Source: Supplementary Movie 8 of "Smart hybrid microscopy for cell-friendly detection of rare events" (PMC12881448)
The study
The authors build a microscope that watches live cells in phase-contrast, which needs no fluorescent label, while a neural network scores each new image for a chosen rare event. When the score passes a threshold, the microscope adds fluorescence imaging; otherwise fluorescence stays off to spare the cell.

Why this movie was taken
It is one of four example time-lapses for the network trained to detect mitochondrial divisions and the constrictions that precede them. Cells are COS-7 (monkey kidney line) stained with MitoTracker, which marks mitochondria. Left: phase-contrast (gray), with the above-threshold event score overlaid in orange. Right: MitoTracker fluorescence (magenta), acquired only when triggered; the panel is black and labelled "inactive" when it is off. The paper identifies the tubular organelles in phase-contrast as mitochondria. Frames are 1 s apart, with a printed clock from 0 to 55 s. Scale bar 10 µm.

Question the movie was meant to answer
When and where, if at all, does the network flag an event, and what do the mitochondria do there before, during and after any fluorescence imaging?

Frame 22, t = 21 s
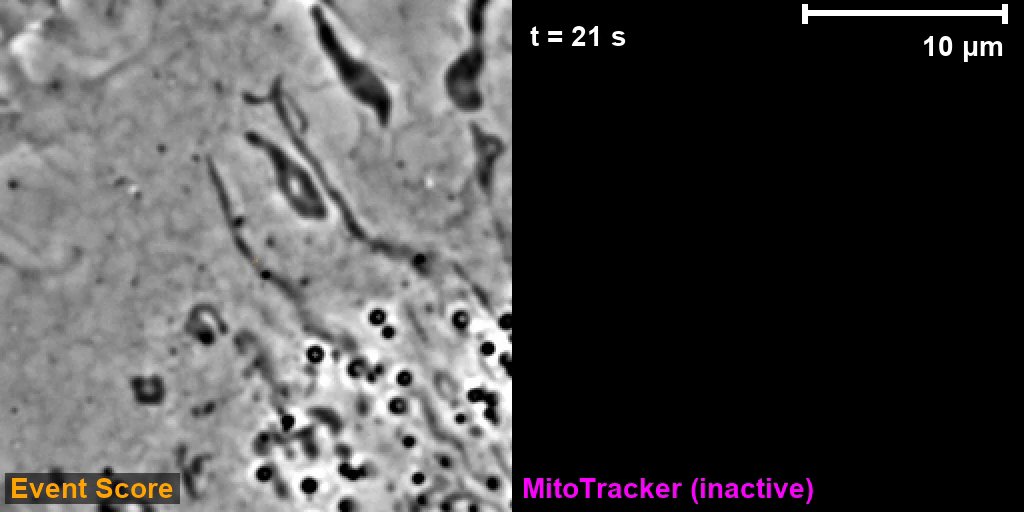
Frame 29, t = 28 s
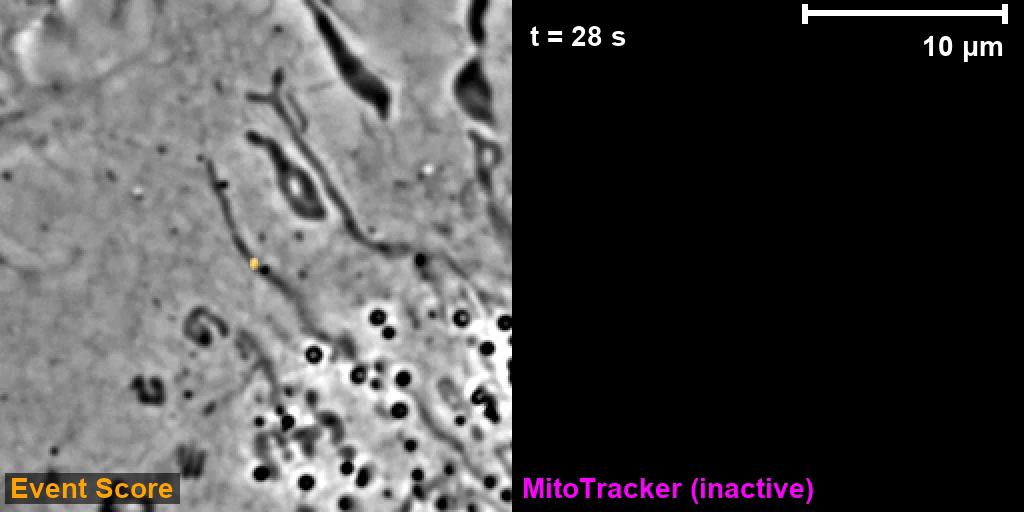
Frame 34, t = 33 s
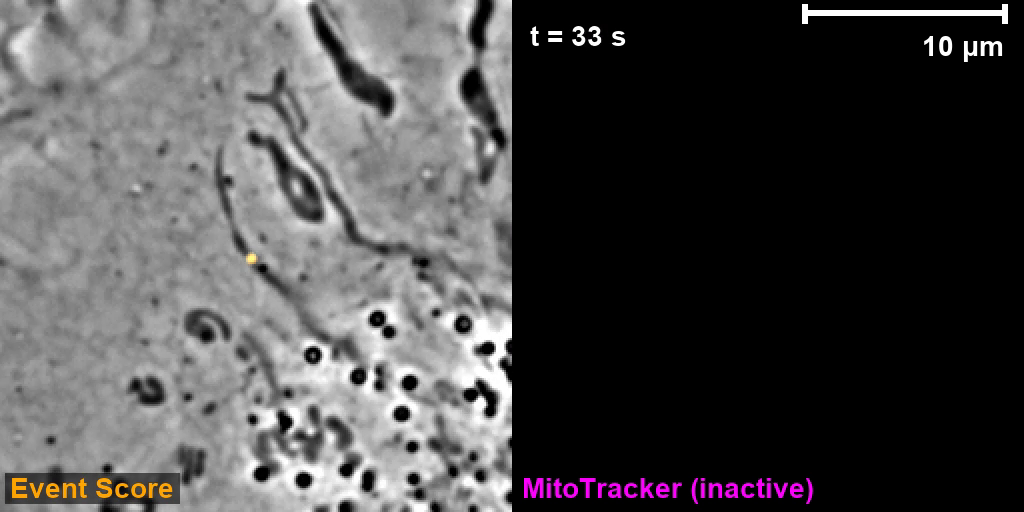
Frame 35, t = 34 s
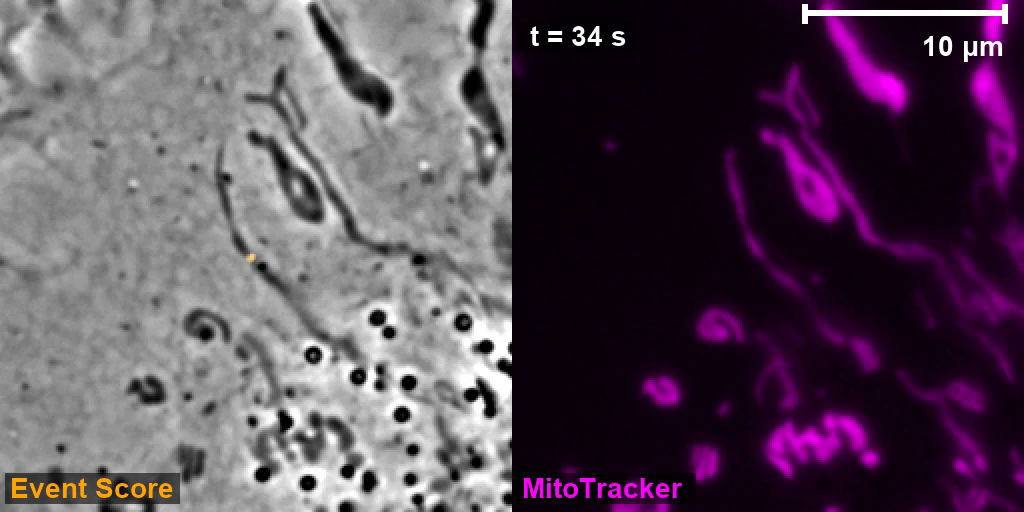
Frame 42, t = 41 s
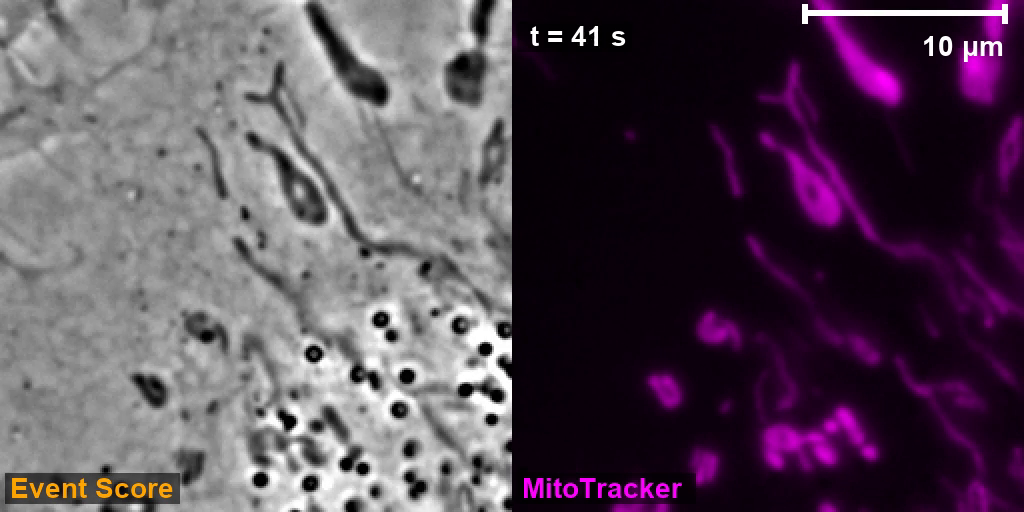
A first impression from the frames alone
Two constrictions on one tubule: the outer one cuts, while the longer-scored inner one relaxes. Frames show scores at the outer site (17-20 s), then the inner site (about 21-34 s), then the outer site again (37 s), with the gap open at the outer site by 38 s. MitoTracker at 34 s dips at both sites but bridges both; only the outer dip deepens. The inner narrowing then eases. Established: Drp1-associated constrictions can stall or reverse. Inference: the two sites are mechanically coupled, so the first cut releases axial tension and rescues the second; alternatively only the outer site was competent for scission. The long persistence of a site that does not cut suggests that score duration does not predict division.

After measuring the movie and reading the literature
The flagged pinch relaxes; its neighbour cuts
On one thin mitochondrion with two pinched spots about 1.9 µm apart, the spot the network flagged longest eased while the other one cut, but the easing began before the cut was complete, so this single event does not support the idea that the cut caused it.

What could not be tested comes first: DRP1 and ER were not imaged, nothing was cut deliberately, and only one event in this movie has both sites measurable. Cause is therefore inferred.

What is seen. A slender COS-7 mitochondrial tubule has two pinched sites 1.9 µm apart. The network flags the outer site at 17-20 s, the inner one in fourteen consecutive frames (21-34 s), then the outer once more at 37 s. The tubule parts at the outer site: phase-contrast is open at 38 s, and MitoTracker in the neck falls from 0.44 of its flanks at 34 s to 0.17 at 38 s and 0.01 at 40 s. The inner dip eases from 0.41 to 0.58, and its absolute minimum rises from 185 (36 s) to 261 (38 s), then settles at 210-241. A fading flank inflates the ratio, width barely changes, and the region looks thin again at 47-48 s. The easing is therefore modest and covers about 36-46 s.

The proposed cause is weak. The inner dip begins easing at 36-37 s, while the outer neck is still bridged, and levels off by 38-39 s. Between 38 and 42 s the inner stump edge moves 0.07 µm; the outer fragment retracts about 1.4 µm. Against my reading, the inner stump does retract later (0.86 µm by 46-47 s), the neck was already stretching before the cut, and at one frame per second coupling before scission remains possible. A parked granule also shifts at 37-38 s. In Movie 10 the one measurable surviving site did not open after its neighbour cut (0 of 1).

Flag versus cut site. Across the five flagged tubules whose fate I examined, three parted away from their longest flag (this one and two in Movie 10, one of those judged by eye) and two parted at or near it (Movies 7 and 11). Flag duration therefore does not reliably mark the cut in these examples; five tubules do not give a rate.

The paper largely shows this already. Supplementary Fig. 8b is the same event with the score switching sites, and the Supplementary Fig. 7 legend states that division may occur away from the global score maximum. The text says constrictions may reverse; reversible repetitive constrictions are described in PMC5472732. What remains new is the frame-by-frame order, which speaks against release of tension by the completed cut. I commit, at about 65%, to an ordinary reversible constriction beside a productive one.

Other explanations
1) Tension release by the completed cut rescues the inner site: about 10%. For: same few seconds; late inner retraction at 43-47 s. Against: inner rise starts before separation, little inner recoil in the first 4 s, no further easing as the gap widens, possible re-thinning; 0 of 1 in Movie 10. Untested: laser cutting, faster imaging.
2) Coupling before scission, as the outer neck thins: about 10%; not excluded by timing.
3) Parked granule: a dark granule sits about 0.3-0.5 µm from the inner site from about t=10 to 36; the dark spot there loses contrast and shifts at 37-38 s as the dip eases. About 10% as main cause. Its identity is unknown, and spot assignment at 37-39 s is ambiguous because a second granule is adjacent. It may also raise the phase-contrast score.
4) Focus or out-of-plane motion: about 5%. Shoulder fading fits; the rise in absolute inner minimum does not.
5) Fluorescence illumination altered the site: the inner score stops as illumination starts at 34 s. Low; no unilluminated control exists.
Rejected: pure granule edge effect, since the MitoTracker dip is real.

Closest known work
Nearest: PMC12881448 (source; opened): same event, same score switching, and the general statement that the cut may fall away from the highest score. Left as new: only the frame-by-frame dip values and the order (inner easing begins before the outer cut).
PMC5472732 (opened): repetitive, reversible constrictions of the inner compartment at conserved sites, associated with later division; differs in cell type, matrix label and Ca2+ link, and no two-site comparison in the passages read.
PMC13627768 (opened): review of reversible pearling and tension; no paired-site rescue after a cut in the passages read.
PMC8429648 (abstract only): lysosomes recruited to division sites; here the granule, of unknown identity, sits at the site that did not cut.
PMC9410301 (abstract only): transient constrictions in Aspergillus.
A membrane-tension study of fission versus reversal is recalled from memory only; the searches did not return it.

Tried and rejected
Automatic tracing jumped onto the bright neighbour; replaced by a constrained trace and a fixed path, which agree in direction and timing but differ in level. Phase-contrast width at the inner site before 34 s was not used because the granule overlaps it, so there is no pre-trigger baseline. FWHM is near the resolution limit. The phase-correlation drift check returned zero shift, probably dominated by the fixed overlay, and is not used. The Movie 10 script stopped after the upper cut, so the lower tubule is unmeasured; with the call budget spent it could not be rerun.

